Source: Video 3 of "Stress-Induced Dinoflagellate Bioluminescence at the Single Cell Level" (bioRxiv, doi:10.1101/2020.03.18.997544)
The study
The authors hold single cells of Pyrocystis lunula on a glass micropipette, stimulate them with either a local fluid jet or direct contact from a second pipette, and record any light with a sensitive camera at high speed.

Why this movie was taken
It appears to show the direct-contact protocol, with a cell between two pipettes (tips at the top left and bottom of the frame). The file has no descriptive caption, so this is inferred from the frames and text. In this protocol one pipette is displaced at constant rate to a set deformation (1-10 µm in the study), held, then returned. No fluorescent marker is described; any emitted light would be the cell's own. Cells are about 40 µm wide and 130 µm long, with a rigid crescent-shaped wall; at night the chloroplasts lie in the cytoplasmic core. Experiments were done in hours 3-5 of the night phase, through a 63x water objective. Single grey panel; no clock or scale bar in the frames shown, and many frames are repeats.

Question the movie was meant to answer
Does the cell emit light when mechanically deformed, and if so, when relative to the pipette's movement, and where?

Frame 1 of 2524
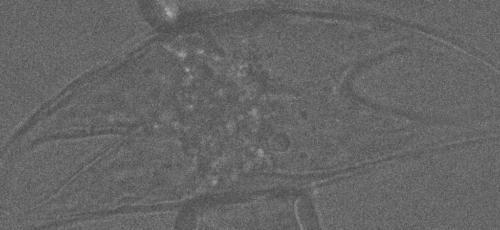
This is one night-phase cell of *Pyrocystis lunula*: a rigid, tapering wall encloses a large vacuole and a compact cytoplasmic core, from which thin strands run out toward the cell ends. The core is the granular mass lying between the two pipettes. Its organelles probably include the night-gathered chloroplasts, though transmitted light alone cannot identify individual granules. The smooth curved boundary in the right half is probably a membrane or cytoplasm edge bordering vacuole.

In dinoflagellates generally, shear or stretch at the cell surface is thought to raise cytosolic calcium and trigger an action potential across the vacuole membrane. Protons then flow from the acidic vacuole into scintillons, small luciferase-bearing organelles, and the drop in pH lets luciferase oxidise luciferin and emit a blue flash, thought to deter grazers (PMC5029497). Here the narrow upper pipette already meets the wall beside the core and the broad lower one faces it across the core, so bringing them together will squeeze the core's region, testing whether deformation, or its rate, is enough to fire this pathway. This frame does not show which of them will move.

The cell now appears at rest. Its wall shows no obvious dent at the upper tip, and no glow rises above the background; the bright specks in the core look like refractile granules rather than emission, so this frame serves as the baseline.

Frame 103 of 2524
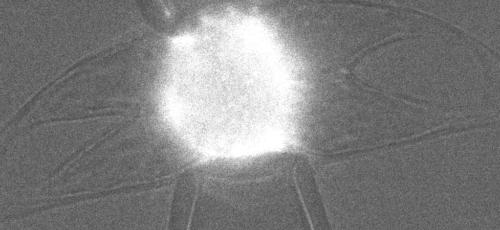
The cell has fired its bioluminescent response while it is being squeezed. It is still dark by frame 52, before the stroke begins. By frame 69 the broad lower pipette is pushing the cell against the stationary narrow one, and the core already glows with the stroke less than half done. Emission is far stronger once the push nears its end at frame 86, and remains high at frame 103, though saturation hides the true peak.

Early light comes from patches near both contacts and along the core's flanks over a diffuse glow, then fills the core. Scintillons there are probably being acidified by a spreading vacuolar action potential. At night the scintillons of this species are reported to lie toward the cell periphery (PMC7084563); here the light comes from the core region, so the bright rim may be a scintillon-rich shell around the core seen edge-on. The cell's ends stay dark, perhaps because they hold few scintillons. That onset precedes the end of loading suggests the cell responds to deformation in progress, but does not separate its rate from its depth.

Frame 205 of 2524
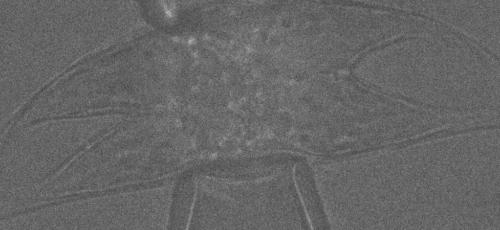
The cell's flash dies away while it is still being squeezed. The lower pipette stays pressed in and the wall stays deformed across its mouth, yet the core dims steadily through frames 120 and 137 and is faint by 154. A dim haze, about a tenth of the peak, still covers the core at 171 and thins to a trace by 205. Holding the deformation therefore does not sustain the flash. This fits a cell that senses deformation as it changes, but a flash that limits itself once triggered would look the same: the vacuolar action potential may be over and scintillon pH recovering, or their available luciferin may be running out. The slow tail after the fast fall suggests that some scintillons recover late or that the luciferase reaction runs down gradually.

The core dims together, with no dark front crossing it. Its rim stays brighter than the centre at frame 137, most of all the upper right side, probably because more scintillons lie there or are seen edge-on. The specks beside the upper tip barely change from 154 to 205, so they are probably refractile granules rather than lingering emission. The core and strands look intact, with no obvious sign of rupture.

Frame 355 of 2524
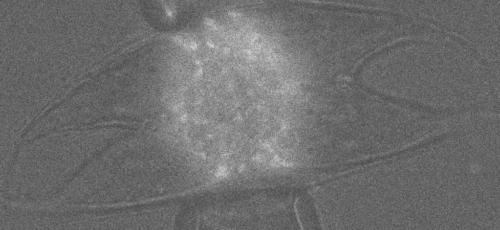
The cell fires a second flash as the squeeze is released. Through frames 230 and 255 only the last few percent of the first flash remain, still fading, with the wall pressed in. By frame 280 the lower pipette has begun to withdraw, the wall is springing back, and the core already glows along its flanks and beside both contacts. Emission saturates by 305, when the wall has largely recovered, then fades through 330 and 355.

Unloading therefore triggers the pathway as well as loading, while steady deformation does not. The cell probably senses a changing strain in either direction, perhaps through altered membrane tension or cytoplasmic flow as the wall rebounds. The first flash evidently did not end because luciferin was used up; the vacuolar membrane had probably recovered enough to fire again, re-acidifying the scintillons.

Light again comes only from the core, strongest at its rim, especially its right flank and the areas beside each pipette, suggesting that the same scintillon-rich region is reused. Saturation prevents comparing the two peaks.

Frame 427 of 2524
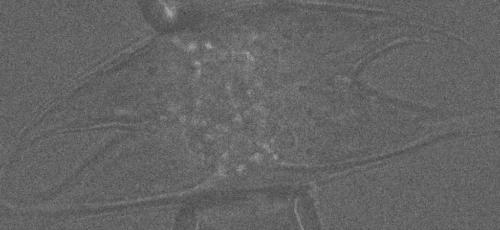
The cell's second flash decays to a trace, now with its wall relaxed between the stationary pipettes. The core dims as a whole, most quickly between frames 355 and 379. About a tenth of the peak remains as diffuse glow at 391, and a thin haze, some six or seven percent, persists even at 427. The upper core and right flank, brightest at 355, still stand out slightly at 367, and no dark front crosses the core.

The first flash faded under a held squeeze and this one fades after release, both with a fast fall and then a slow tail, so darkening does not depend on whether the cell is deformed. Light also outlasts the wall's rebound. This favours a self-limiting flash, its decay probably set by scintillon pH recovery and the luciferase reaction, though luciferin depletion could contribute. The slow tail probably means that some scintillons stay acidified well after most have recovered.

The specks left in the core keep their positions and brightness from 403 to 427, so they are probably refractile granules. The core and strands look intact, with no obvious sign of injury after two flashes.

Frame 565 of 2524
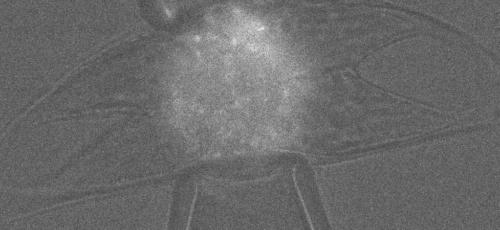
The cell fires a third flash as it is squeezed again, then begins to dim while the squeeze is held. It is dark through frame 473 and still dark at 496, when the lower pipette has made part of its stroke and started to lift the wall and core. By 519 the stroke is complete and the core is brilliant, so emission began late in loading or just as it ended. A little movement is evidently not enough; the cell probably needs a threshold deformation, though a short response delay would look similar.

The whole pathway has therefore reset since the unloading flash, with enough usable luciferin left to fire again. The same rim regions light up, strongest beside both contacts. By 542 the left-flank patch has faded into the general glow, and by 565 the core beside the upper tip outlasts the rest. Scintillons may be denser or slower to recover there. The pipette and wall barely move from 519 to 565, again fitting a self-limiting flash.

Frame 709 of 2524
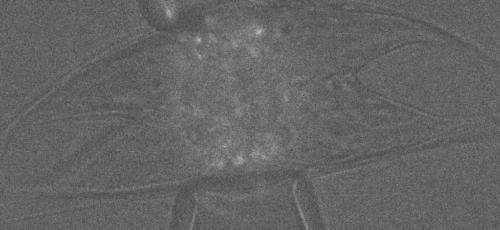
The cell ends its third flash while still squeezed, then begins a fourth as the squeeze is released. The core dims through frames 589 and 613, the patch beside the upper tip outlasting the rest, and shows no clear glow from 637 to 685, although the wall stays pressed in. By 709 the lower pipette has withdrawn some way, the wall is rebounding, and a weak glow has returned.

The load-and-release pattern has therefore repeated: changing strain triggers emission, while held strain does not. The dark hold probably lets the vacuolar membrane regain excitability and scintillon pH recover.

The new light is strongest in a granular cluster beside the lower contact, with a smaller patch near the upper tip and a faint haze between. Scintillons near the contacts probably fire first, or are simply densest there. Some specks may brighten by shifting focus as the core moves back, but the haze supports real emission.

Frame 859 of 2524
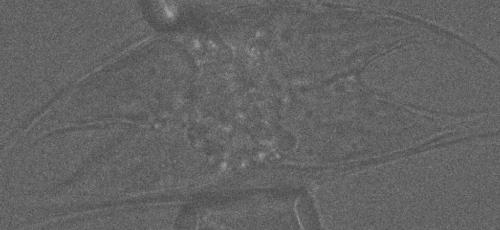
The cell completes its fourth flash as the squeeze is released, then returns to darkness. The weak glow at frame 709 was its onset: by 734 the lower pipette has almost finished withdrawing and the whole core shines, most strongly beside the upper tip and in a narrow band above the lower contact. The cell's ends again stay dark.

The core remains readable through the glow at 734, unlike the saturated second flash, so this unloading response looks weaker, although a brief peak between frames could be missed. Less usable luciferin or incomplete recovery of excitability could explain this.

The lower band is nearly gone by 784, while the upper patch lingers faintly to 809, as it did in the third flash. Scintillons there are probably denser or slower to recover their pH. From 834 no clear glow remains, with wall and pipettes nearly still. Granules persist near both contacts, so some bright specks at 709 were probably refractile rather than emitting.

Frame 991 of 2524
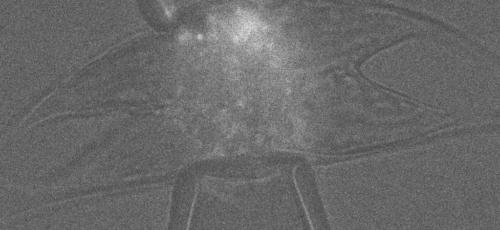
The cell fires a fifth flash as it is squeezed a third time, and the flash begins to fade while the squeeze is held. It is dark through frame 903 and still dark at 925, about halfway through the lower pipette's stroke. By 947, with the stroke essentially complete, the whole core glows. As in the third flash, partial deformation is not enough, fitting a threshold or a short response delay.

Granules and strands stay readable through the glow at 947, so this response looks weaker than the earlier loading flashes, although a brief peak between frames could be missed. With the fourth flash also weak, the cell is probably running short of usable luciferin or recovering incompletely between stimuli; adapting mechanosensors would look similar.

The band against the lower contact fades first, between 947 and 991, while the patch beside the upper tip stays bright at 969 and outlasts the dimming core. This third repeat of that lingering patch suggests a lasting regional difference in scintillon density or pH recovery.

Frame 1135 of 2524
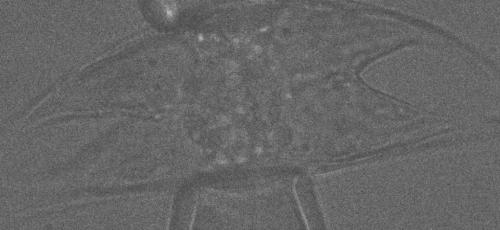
The cell ends its fifth flash while still squeezed, then stays dark as the squeeze starts to ease. The glow beside the upper tip is the last to go, confined to that patch at frame 1015 and reduced to a trace at 1039, with nothing clearly above background from 1063 to 1111. The lower pipette holds the wall pressed in throughout, so a third dark hold supports a self-limiting flash that steady strain cannot sustain.

By 1135 the lower pipette has begun to withdraw and the wall and core are following it, yet no diffuse glow has appeared. As in loading, a small change in strain is probably not enough, or the response lags; a fatigued pathway is also possible.

Granules near the lower contact look sharper at 1135 without any haze, probably because the core has moved through focus. This makes the similar cluster at frame 709 weaker evidence that scintillons there fire first.

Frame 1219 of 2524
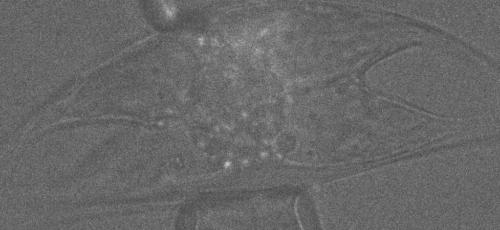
The cell fires a sixth flash as the third squeeze is released, so the darkness at frame 1135 reflected a threshold or delay in the response, not a pathway too fatigued to fire. Light appears first, at about frame 1141, in the lower part of the core beside the withdrawing contact, above all its right corner. By 1149 the lower pipette has essentially finished withdrawing and the whole core glows, strongest beside the upper tip and at that corner. Granules stay readable through it, and the peak is only about 60 percent of the fourth flash, the previous release response, so the cell's output is still falling.

The two bright regions follow different courses. The lower patch peaks near 1151 and has fallen by about half at 1177, whereas the upper patch brightens to about 1166, then leaves a trace of haze at 1219. Scintillons near the lower contact are evidently activated earlier and may recover their pH sooner. A signal spreading from the moving contact would explain this order, but slower local acidification in the upper core would too. The fading while the pipettes are still again fits a self-limiting flash.

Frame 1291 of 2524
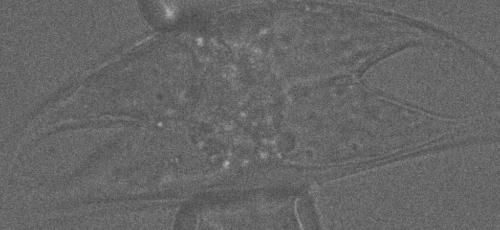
The cell finishes its sixth flash and returns to rest, with its wall relaxed and both pipettes essentially still. The last haze, in the upper core beside and to the right of the narrow tip, thins through frames 1231 and 1243, is only a trace by 1255 and is gone by about 1280. This slow tail, fading with no further strain change, is probably the final scintillons recovering their pH and the remaining luciferase reaction running down. It again shows that region to be the last to go dark, whether the cell has just been squeezed or released.

The granules under the tip and above the lower contact keep their places and stay visible after the haze has gone, so they are probably refractile rather than emitting. The core and its strands still look intact after three squeeze-and-release cycles, so the weaker later flashes probably reflect a depleted or incompletely recovered pathway rather than gross damage.

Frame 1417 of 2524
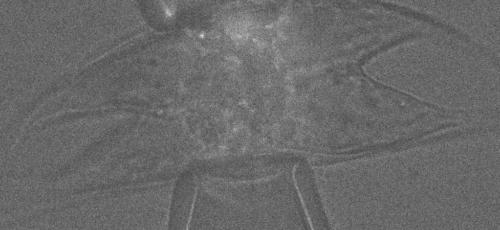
The cell fires a seventh flash at the fourth squeeze, and this time its light clearly shifts across the core. It is still dark at frame 1354, with the lower pipette more than half way through its stroke, again fitting a threshold or a short delay. By 1375 the stroke is complete and the core glows, brightest above the lower contact and along both flanks, while the region near the upper tip is still weak. By 1396 that upper region is brightest and the lower band is dimming; at 1417 the upper patch remains, also fading, with the squeeze held.

The upper patch therefore rises late as well as lingering, so slow pH recovery alone cannot explain its persistence. Activation may spread from the moving contact, but dinoflagellate action potentials generally travel fast, so slower local acidification or luciferase chemistry is also plausible. Granules stay readable throughout, so this flash again looks weaker than the first loading flash, probably reflecting limited luciferin or incomplete recovery.

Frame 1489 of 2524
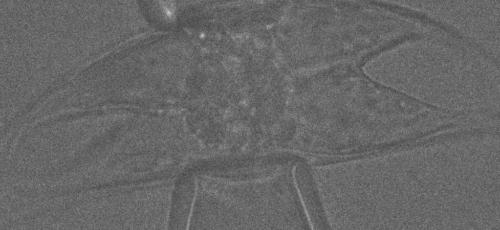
The cell ends its seventh flash while still squeezed, completing a fourth dark hold. The last emission, strongest in the core beside and to the right of the narrow upper tip, falls steadily, losing about a third between frames 1417 and 1429. At 1441 a trace remains in the upper core and along the right flank, and it has essentially gone by about 1465. The lower pipette and the indented wall stay put throughout, so steady strain again fails to sustain light. Scintillon pH is probably recovering once the vacuolar action potential has passed.

After the stroke, this tail disappears sooner than in the fifth flash, whose upper core still glowed faintly at frame 1039. Less usable luciferin could explain that, but a weaker flash would also sink into the background earlier.

The bright speck near the tip and the granules along the core's right flank persist unchanged through the dark hold, so they are probably refractile. The core and strands show no obvious damage, and the cell is probably regaining excitability while still deformed.

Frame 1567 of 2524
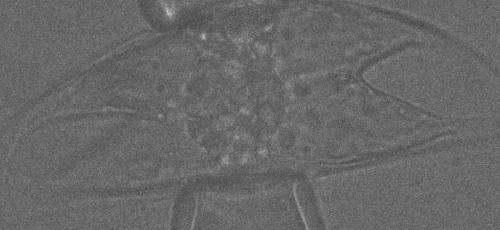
The cell stays dark through the fourth hold and through the first part of the release, repeating what it did at frame 1135. The lower pipette keeps the wall indented through frame 1541, starts to ease back by 1554 and has clearly withdrawn part way by 1567, with the wall and lower core following it. No diffuse glow rises over the core, so early unloading has not visibly fired the pathway. The strain change is probably still below threshold, or the response lags; stronger fatigue is possible until the stroke finishes.

Granules above the lower contact and near the upper tip look brighter at 1567, but dark rounded bodies in the core also sharpen, which light emission would not cause. The relaxing core has probably moved through focus, although a few scintillons beginning to emit cannot be excluded.

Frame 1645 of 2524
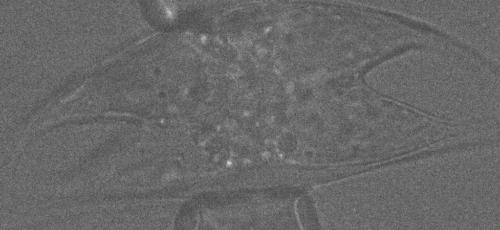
The cell fires an eighth flash as the fourth squeeze is released, so the darkness at frame 1567 was again a threshold or delay rather than failure. Light comes up from about frame 1571, fastest at the core's lower right corner. By 1580 the lower pipette has essentially finished withdrawing and a diffuse glow fills the core, strongest at that corner and in the upper core beside the narrow tip. This release response is about half as bright as the sixth flash, probably limited by usable luciferin or incomplete recovery.

The regions run on different clocks. The left flank is already fading by 1593, the corner is on its plateau, and the upper core is only now reaching its peak. The upper haze then sinks to half by about 1611, while the corner takes until the early 1620s and an arc along the lower right edge is still the brightest feature at 1632. At 1645 faint traces remain there, along the right edge and near the upper tip. In the fourth to seventh flashes the upper region outlasted the rest; here the lower corner does. Local decay therefore varies between flashes, which argues against a fixed difference in scintillon pH recovery; local luciferin reserves or the changing route of activation may matter.

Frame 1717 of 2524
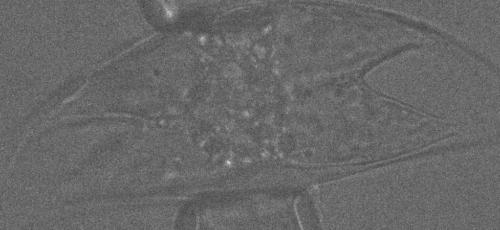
The cell's eighth flash fades out and the cell then rests in darkness, with its wall relaxed and both pipettes essentially still. The last traces, along the right edge of the core, at its lower corner and near the upper tip, thin from frame 1645 and are gone by about 1670; from then to 1717 no glow rises in the core. The cell does not fire spontaneously during this pause, which strengthens the link between each flash and a change in strain. Simply staying in contact with both pipettes is not enough.

The scintillons have probably returned to their resting pH while the vacuolar membrane regains excitability, although neither can be seen without emission. The bright granules under the upper tip and above the lower contact keep their places and brightness, again fitting refractile bodies. The core and strands show no obvious damage after four squeeze-and-release cycles, so a fifth squeeze would test how much usable luciferin and excitability remain.

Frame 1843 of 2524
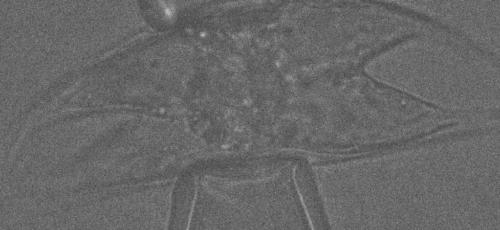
The cell gives no visible flash at its fifth squeeze, the first complete loading stroke to leave it dark. It rests through frame 1759, the lower pipette is part way in at 1780, and by 1801 the wall is pressed in and the core pushed toward the upper tip. No diffuse glow appears then or during the hold to 1843. Earlier loading flashes were already visible once the stroke was complete and outlasted this sampling interval, so a comparable one is unlikely to have been missed, though a very brief or dim one could be.

After the weaker flashes, this probably marks exhaustion of the response. Usable luciferin may be spent, the vacuolar membrane may not be firing, or the mechanosensors may have adapted; light alone cannot separate these. A flash on release would show that luciferin remains.

The core and strands look intact, so gross damage is not evident. The granules above the lower contact dim as they shift, probably leaving focus.

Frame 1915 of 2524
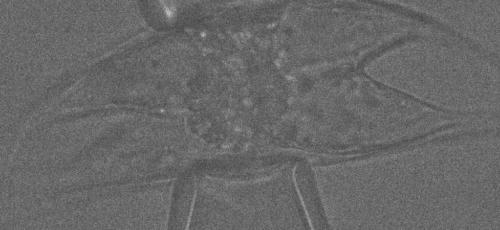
The cell stays dark through the rest of its fifth hold, so the fifth squeeze has produced neither a loading flash nor a visible delayed one. The lower pipette keeps the wall indented, and no diffuse glow rises over the core, its rim or the regions beside the contacts from frame 1843 to 1915. This makes a merely slow response unlikely, and it again shows that steady strain does not trigger emission.

Earlier holds were dark because a flash had ended; this one is dark with no visible flash before it. Spent luciferin, a vacuolar membrane that fails to fire and adapted mechanosensors all remain possible, and the coming release should help separate them.

The granules near both contacts keep their places. Dark rounded bodies beside the core's right strand sharpen and blur between frames, probably through slight cytoplasmic movement or focus. The core, strands and vacuole boundary look intact, so the silence is not explained by obvious rupture.

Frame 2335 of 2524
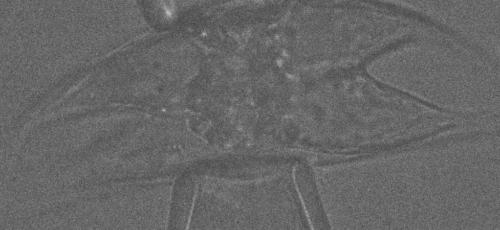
The cell still answers the fifth release, but only with a faint, patchy ninth flash, and then stays dark through a sixth squeeze. As the lower pipette withdraws between about frames 1981 and 2008, a dim glow appears first at the core's lower right corner (1996), then where a strand leaves the right flank (2001) and in the upper core (by 2011), with a thin haze between. It is about a quarter as strong as the eighth flash and mostly gone by 2040. These are soft patches that fade with the pipettes still, so they are emission rather than granules moving through focus.

Between about 2066 and 2091 a second, fainter glow rises and falls around that strand root and the right flank while both pipettes are stationary. *P. lunula* is known to flash spontaneously at night (PMC5029497), so this may be a spontaneous or delayed local discharge.

The sixth squeeze, from about 2196 to 2221, gives no light then or during the hold to 2335. Some luciferin clearly remains after the silent fifth squeeze. The core's supply is probably nearly spent, with loading now too weak a trigger, or firing may no longer spread through the whole cell. The core, strands and vacuole boundary persist, so gross damage does not explain it.

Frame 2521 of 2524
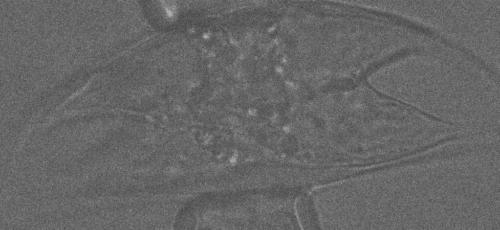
The cell answers the sixth release with one last, local glow while most of its core stays dark. The wall is still indented through frame 2397. As the lower pipette withdraws, between about 2406 and 2436, a soft patch lights from about 2426 at the root of the strand leaving the core's right flank, with a weaker tail up that flank. It peaks near 2436 to 2446, after most of the wall's rebound, then fades with the pipettes still and is gone by about 2490. Unlike the earlier release flashes, it does not begin beside the lower contact.

The wall recoils much as before, so the stimulus probably still reaches the cell, and release can still fire some scintillons after a squeeze that lit none. If the vacuolar action potential still crosses the whole membrane, only the scintillons at this site may retain usable luciferin; alternatively, firing itself may now stay local. Complete loss of luciferin or of mechanosensing is therefore unlikely.

Granules above the lower contact sharpen as the core moves back, then stay bright without haze, which fits refocusing rather than emission. The core and strands persist, so the cell ends dark but without obvious rupture; whether the full response would recover with longer rest is untested.

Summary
This *Pyrocystis lunula* cell turns changing mechanical strain into brief flashes from its cytoplasmic core. In dinoflagellates generally, surface stress is thought to trigger a calcium rise and a vacuolar action potential, which acidifies scintillons and activates luciferase (PMC5029497); none of these steps is visible here. The lower pipette squeezed the cell six times. The first four cycles each gave one flash on loading (onsets near frames 67, 503, 937 and 1367) and one on release (279, 708, 1137 and 1567). Each flash faded while the pipettes were still, the early ones leaving a slow tail, so it is probably self-limiting. The first two saturate; from the third on, each whole-core flash was weaker than the one before, whether from loading or release. The fifth and sixth squeezes gave no light, but their releases still did: a faint patchy glow (about 1992–2040) and a single patch at the root of the right strand (about 2426–2490). The response had therefore shrunk and become local rather than vanished; the core stayed without obvious rupture.

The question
Yes: the cell emits light when deformed. Light began during or just after loading and again during release, and was not sustained by holding. Onset, taken as a tenth of each flash's own peak, slid later through successive loading strokes: about a third, two thirds and nine tenths of the way in, then just after the stroke ended. In the first four releases it slid from about 30 to 50 percent. Light came from the core, often strongest at its rim and near the contacts, while the cell's ends stayed dark. Later release flashes began in the lower core beside the moving contact, apart from the last. The movie cannot separate strain rate from depth or give delays in real time, and one cell cannot establish generality, although a second cell in the paper's Video 2, apparently jet-stimulated, also lit repeatedly from its core.

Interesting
1. Output ran down and loading failed before release did. In *P. fusiformis* about 15 percent of the reaction molecules are used per flash (PMC5029497), so eight flashes could plausibly drain the luciferin, but weaker vacuolar firing or sensor adaptation would also fit, and a rising threshold could explain the later onsets. I am confident of the decline and the local residue, not the cause. Acidifying the cell would reveal remaining luciferin; calcium or voltage recording and longer rest would test the other steps.

2. Regional timing varied. In the sixth to eighth flashes the lower core led and the upper core peaked 5 to 15 frames later; in the eighth the lower right corner was last to fade. A faint glow at the right flank near frames 2066–2091 arose with both pipettes still, perhaps a spontaneous or delayed local discharge. These could reflect the activation route, or local scintillon pH or luciferin. I am fairly sure of the pattern. Faster unsaturated imaging with a pH reporter, and moving the contact, would test it.

3. The core's outline and the right vacuolar boundary changed: a rounded edge at frame 1 became pointed and joined to a thick strand by 1219, remaining so at 2521. Squeezing may remodel the cytoplasm, but cell rolling or focus could mimic this, so confidence is low. The last glow came from that strand's root, so scintillons may lie there too. Z-stacks of squeezed and merely held cells, with and without actin inhibitors, would help.

